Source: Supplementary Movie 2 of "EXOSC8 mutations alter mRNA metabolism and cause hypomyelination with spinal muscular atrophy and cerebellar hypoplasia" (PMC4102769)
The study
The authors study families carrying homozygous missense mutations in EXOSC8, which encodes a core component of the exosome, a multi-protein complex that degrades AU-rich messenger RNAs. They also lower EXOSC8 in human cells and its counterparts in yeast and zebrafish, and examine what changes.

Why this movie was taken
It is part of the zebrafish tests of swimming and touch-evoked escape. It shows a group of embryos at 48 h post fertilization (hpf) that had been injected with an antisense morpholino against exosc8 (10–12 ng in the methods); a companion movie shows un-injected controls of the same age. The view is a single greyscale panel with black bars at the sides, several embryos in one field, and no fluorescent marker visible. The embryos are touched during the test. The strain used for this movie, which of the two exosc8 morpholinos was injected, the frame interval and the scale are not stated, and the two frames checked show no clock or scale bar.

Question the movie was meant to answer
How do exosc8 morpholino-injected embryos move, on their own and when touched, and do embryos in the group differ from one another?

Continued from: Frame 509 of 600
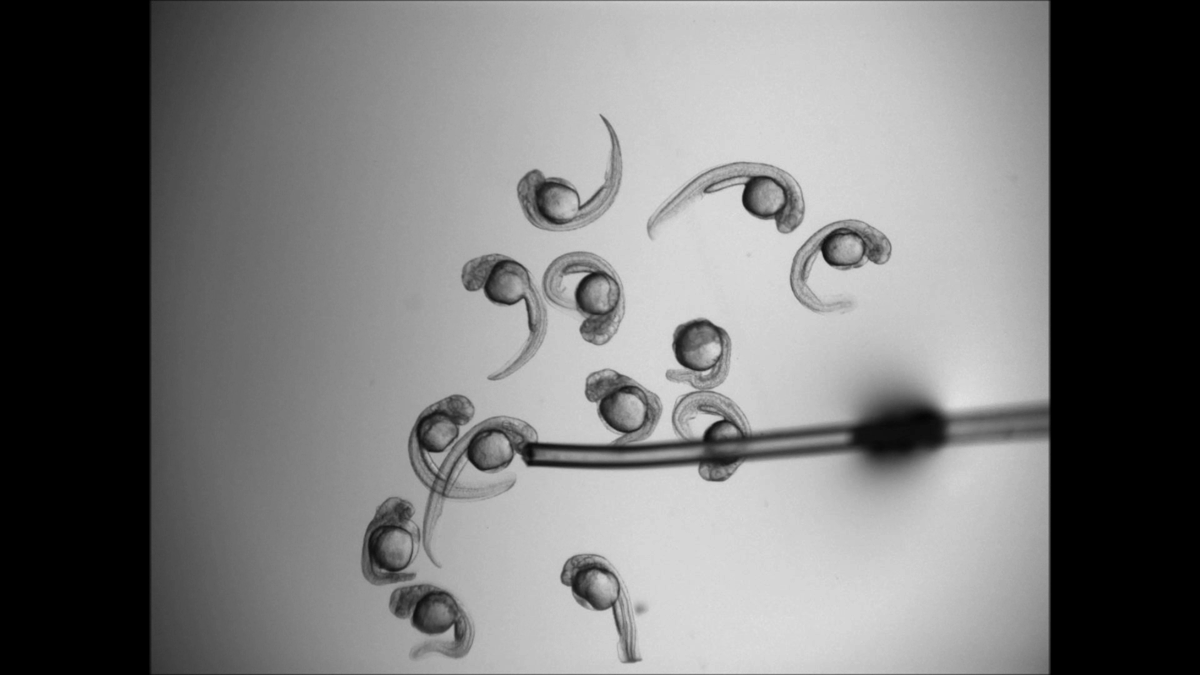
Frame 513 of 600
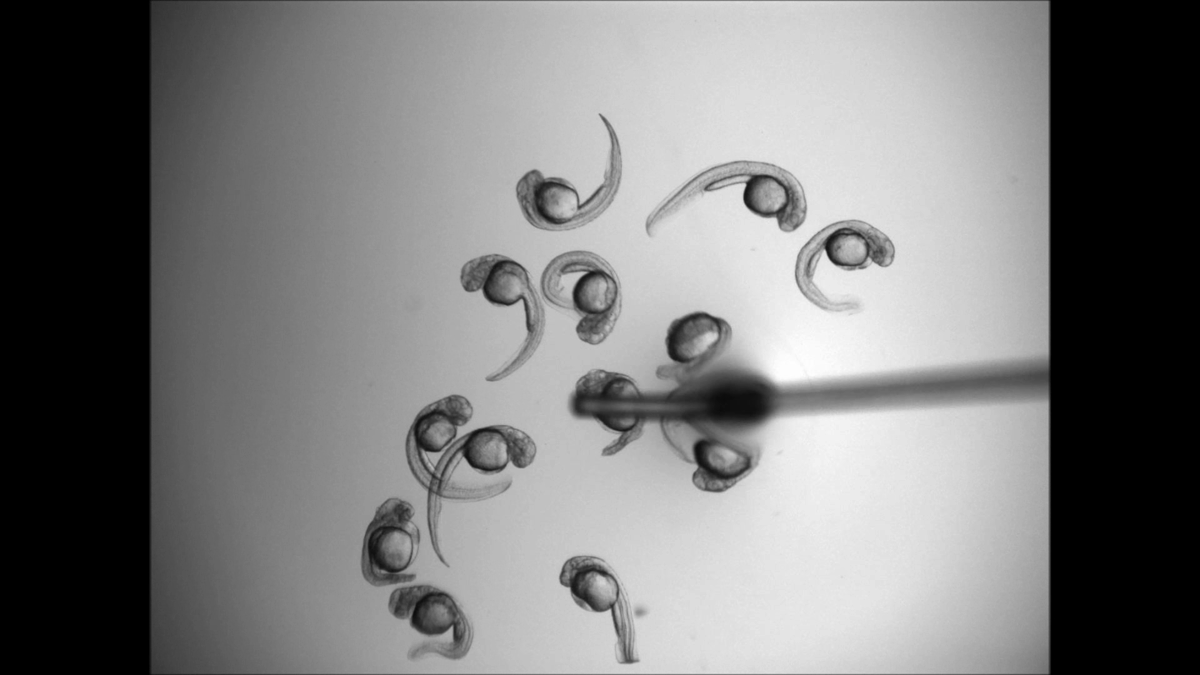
The touched long-tailed embryo makes no further stroke once the probe leaves. Its head comes into clear view, its tail relaxes slightly toward its usual arc, and its yolk and trunk stay where the turn left them. Earlier responders kept coiling after the probe withdrew, so this bout was shorter: one sweep, then rest. The circuit may have fired once and stopped, as a weak or unsustained rhythm would, or the stimulus may simply have been weaker. These few frames cannot exclude a delayed response.

The probe tip now lies over the head and yolk of the nearby short-bodied embryo, which has not bent or moved away. Its tail becomes visible mainly because the shaft no longer covers it, and the blurred tip suggests the probe is lifted, so this is not yet a failed touch response. The embryo touched at the head earlier and the short, kinked one beside the shaft appear slightly displaced, with distorted yolks, which fits surface refraction rather than contraction. The other embryos rest.

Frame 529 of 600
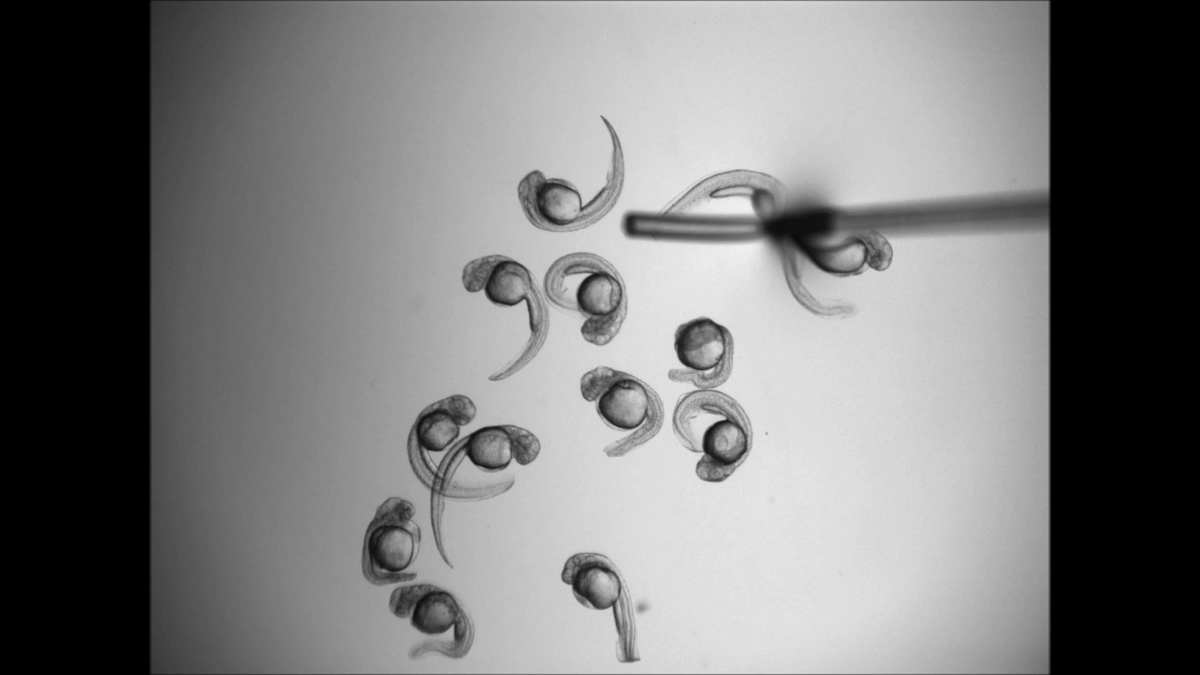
The short-bodied embryo shows no touch response that I can detect: once the probe lifts, its head, yolk and hooked tail lie where they were, with no bend or swimming stroke afterwards. Because the tip was out of focus, it may never have pressed the skin, so this does not establish a sensory or motor block. The curled and the short, kinked embryos regain their usual outlines and places as soon as the shaft moves away, which supports surface refraction over contraction.

The probe then passes over the outlying long-tailed embryo and its C-shaped neighbour, and neither swims. Their yolks appear drawn toward the probe's dark base, but their tails hold the same arcs and the neighbour's head barely moves, so this again looks optical. Real touch is uncertain here, and the first embryo's head and yolk are partly hidden, so a small twitch could be missed. The untouched embryos rest, with no spontaneous bending.

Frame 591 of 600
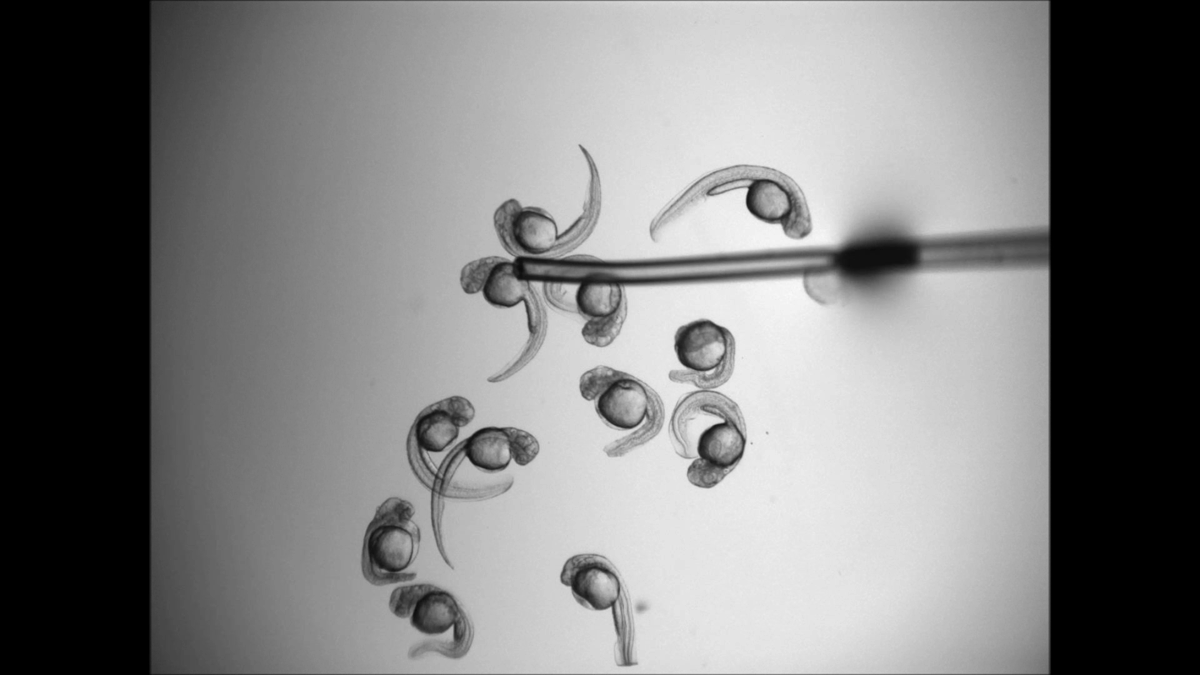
Touch again moves a long-tailed embryo without triggering an escape. The probe rests over its trunk beside the yolk for some time with no bend, and only when the probe sweeps toward the neighbouring embryo does it move with it, by almost one yolk diameter. Its heading and tail arc stay the same throughout, so this is passive carriage rather than propulsion. This is the upper embryo that circled after the first touch, so its sensory neurons, spinal circuit, motor axons and muscle are not permanently blocked. Its silence now suggests a response that varies from touch to touch, perhaps because gentle yolk contact is a weak trigger, or because the animal has habituated or tired. The neighbour now under the tip, another earlier responder, has not bent either, but contact there is too recent to judge.

The outlying long-tailed embryo and its C-shaped partner regain round yolks with unchanged arcs once the dark base moves off, confirming that their apparent stretching was optical. The base later hides the partner again. A coiled embryo far from the probe turns very slightly and slowly, which suggests drift more than muscle contraction. The others rest.

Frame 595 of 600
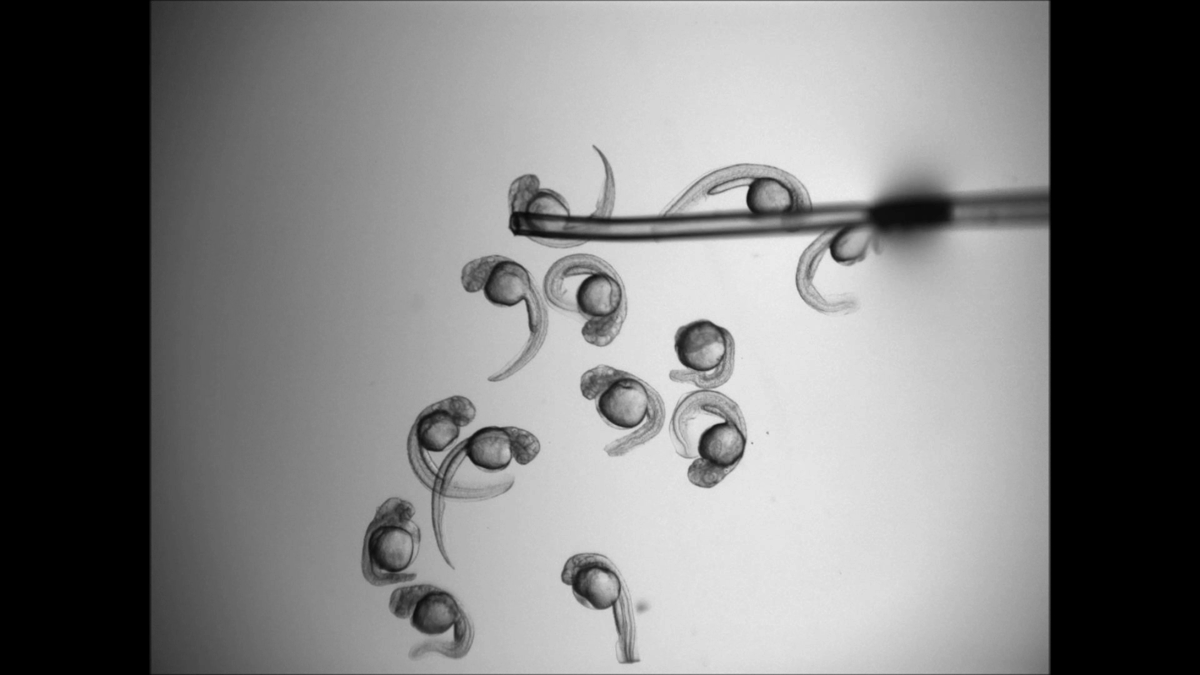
The embryo that was under the probe tip gives no visible response: once the tip leaves its yolk, its head, trunk and tail lie exactly where they were. That adds another touch without escape, although yolk contact may excite skin sensory neurons poorly, and only a few frames have passed since contact.

The adjoining long-tailed embryo holds still while the tip nears its yolk, then shifts by roughly half a yolk diameter in a single frame step as the probe sweeps over it. It moves in roughly the probe's direction with nearly the same tail arc, so this is most likely a push. A brief contraction cannot be excluded, because the shaft hides part of its trunk and the tail has not yet had time to show any following strokes.

The C-shaped embryo emerges from behind the probe's dark base with its curve unchanged, and the outlying long-tailed embryo keeps its posture beneath the shaft, with no sign of swimming. The others rest.

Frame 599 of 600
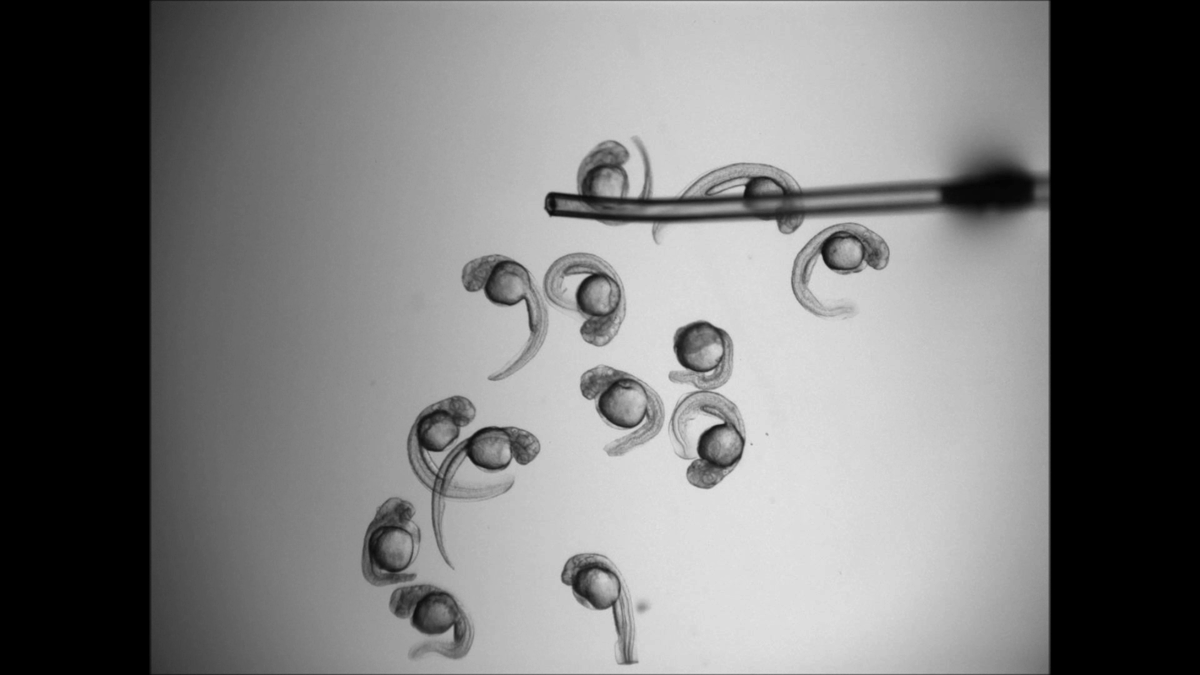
The long-tailed embryo last under the tip now probably bends in response to touch, which weakens my earlier reading of a simple push. Its tail first opens outward and its yolk shifts away from the tip while the tip hardly moves. The tail then swings back toward the head as the body turns, ending about one and a half yolk diameters away. Two opposite tail movements suggest active contraction, so touch may have recruited spinal motor neurons and trunk muscle. The second step coincides with the probe moving the same way, so pushing or drag on the tail could contribute. The movie ends too soon to tell whether swimming follows.

The C-shaped embryo, now fully visible, keeps its head position and arc, and the outlying long-tailed embryo also holds its arc under the shaft. The others rest. Across the movie, most long-tailed embryos that were clearly touched bend, several of them repeatedly, but none visibly escapes. Of the short-bodied ones, one coils unprompted while the kinked one never clearly bends; the movie cannot locate the defect.

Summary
In a normal 48 hpf embryo, touch excites skin sensory neurons, hindbrain and spinal circuits drive motor neurons, and alternating trunk bends carry the animal away. Exosc8 knockdown should slow turnover of AU-rich mRNAs, but the movie shows only the outcome in body and movement. Times are frame numbers, because the frame interval is unknown; each image is held for two frames.

Thirteen embryos have curved, unequally developed bodies. One short-bodied embryo coils before the probe appears (1–23). After touch, the upper long-tailed embryo bends and turns nearly full circle off the probe (119–157), and its neighbour folds and opens repeatedly (175–191). The curled embryo tightens and releases twice (221–233). One of the long-tailed pair turns full circle with several coils (297–329), and its partner bends once the probe lifts (347–357). A head-touched embryo squirms (417–433), one of the overlapping embryos makes a single sweep (503–507), and the upper embryo probably bends again at the end (597–599). The short, kinked embryo barely changes (377–399), and a short-bodied one is mostly carried along (451–475). All 13 embryos are still in view at the end.

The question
Mostly answered. Spontaneous movement is sparse: before the probe, one of 13 embryos moves, and the same one coils again (415–437). Touched embryos bend, often in long bouts, yet move little more than two yolk diameters, and none swims away. In the companion control movie the embryos are nearly straight, two bend and leave the field within a few frames of touch, and the field is empty by the end. The embryos do differ: most long-tailed ones that were clearly touched, and the curled one, bend, whereas the short, kinked one keeps its posture.

Pushing by the probe, rolling that mimics bending, uncertain contact and unequal touch sites limit scoring, and some embryos were never touched. Failure to react at once is weak evidence, since one control also tolerates nudging before it flees and some morphants respond to one touch but not another. Without rescue or a dose series, specificity to exosc8 cannot be judged.

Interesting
Bending is separated from swimming (131–191, 297–329). Strong bends mostly close toward the already concave side and turn the animal on the spot. Sensory input and muscle contraction are therefore at least partly intact; what fails may be left-right alternation, the force of each stroke, or a straight axis to push with. I am moderately confident. High-speed tail tracking, motor-nerve recordings in paralysed embryos and muscle force measurements would separate these.

The movements look younger than 48 hpf. In normal development strong one-sided coils come first and touch-evoked swimming appears around 27 hpf (PMC8492062), and exosc8 knockdown is reported to cause developmental delay with motor neuron defects (PMC5986733). Repeated coils after touch and spontaneous coils in one untouched embryo (1–23, 415–437) would fit delay, but a curved body could make any swimming stroke look like a coil. Confidence is low to moderate. Recording from 20 to 72 hpf beside stage-matched controls would test it.

Body form only loosely tracks responsiveness: the kinked embryo does least, but a short-bodied one coils unprompted. Dose could drive both, or the deformed axis could itself impede movement. Confidence is low. Scoring morphology and standardised head and tail touches blind, with graded doses, mRNA rescue and a mutant, would test this.

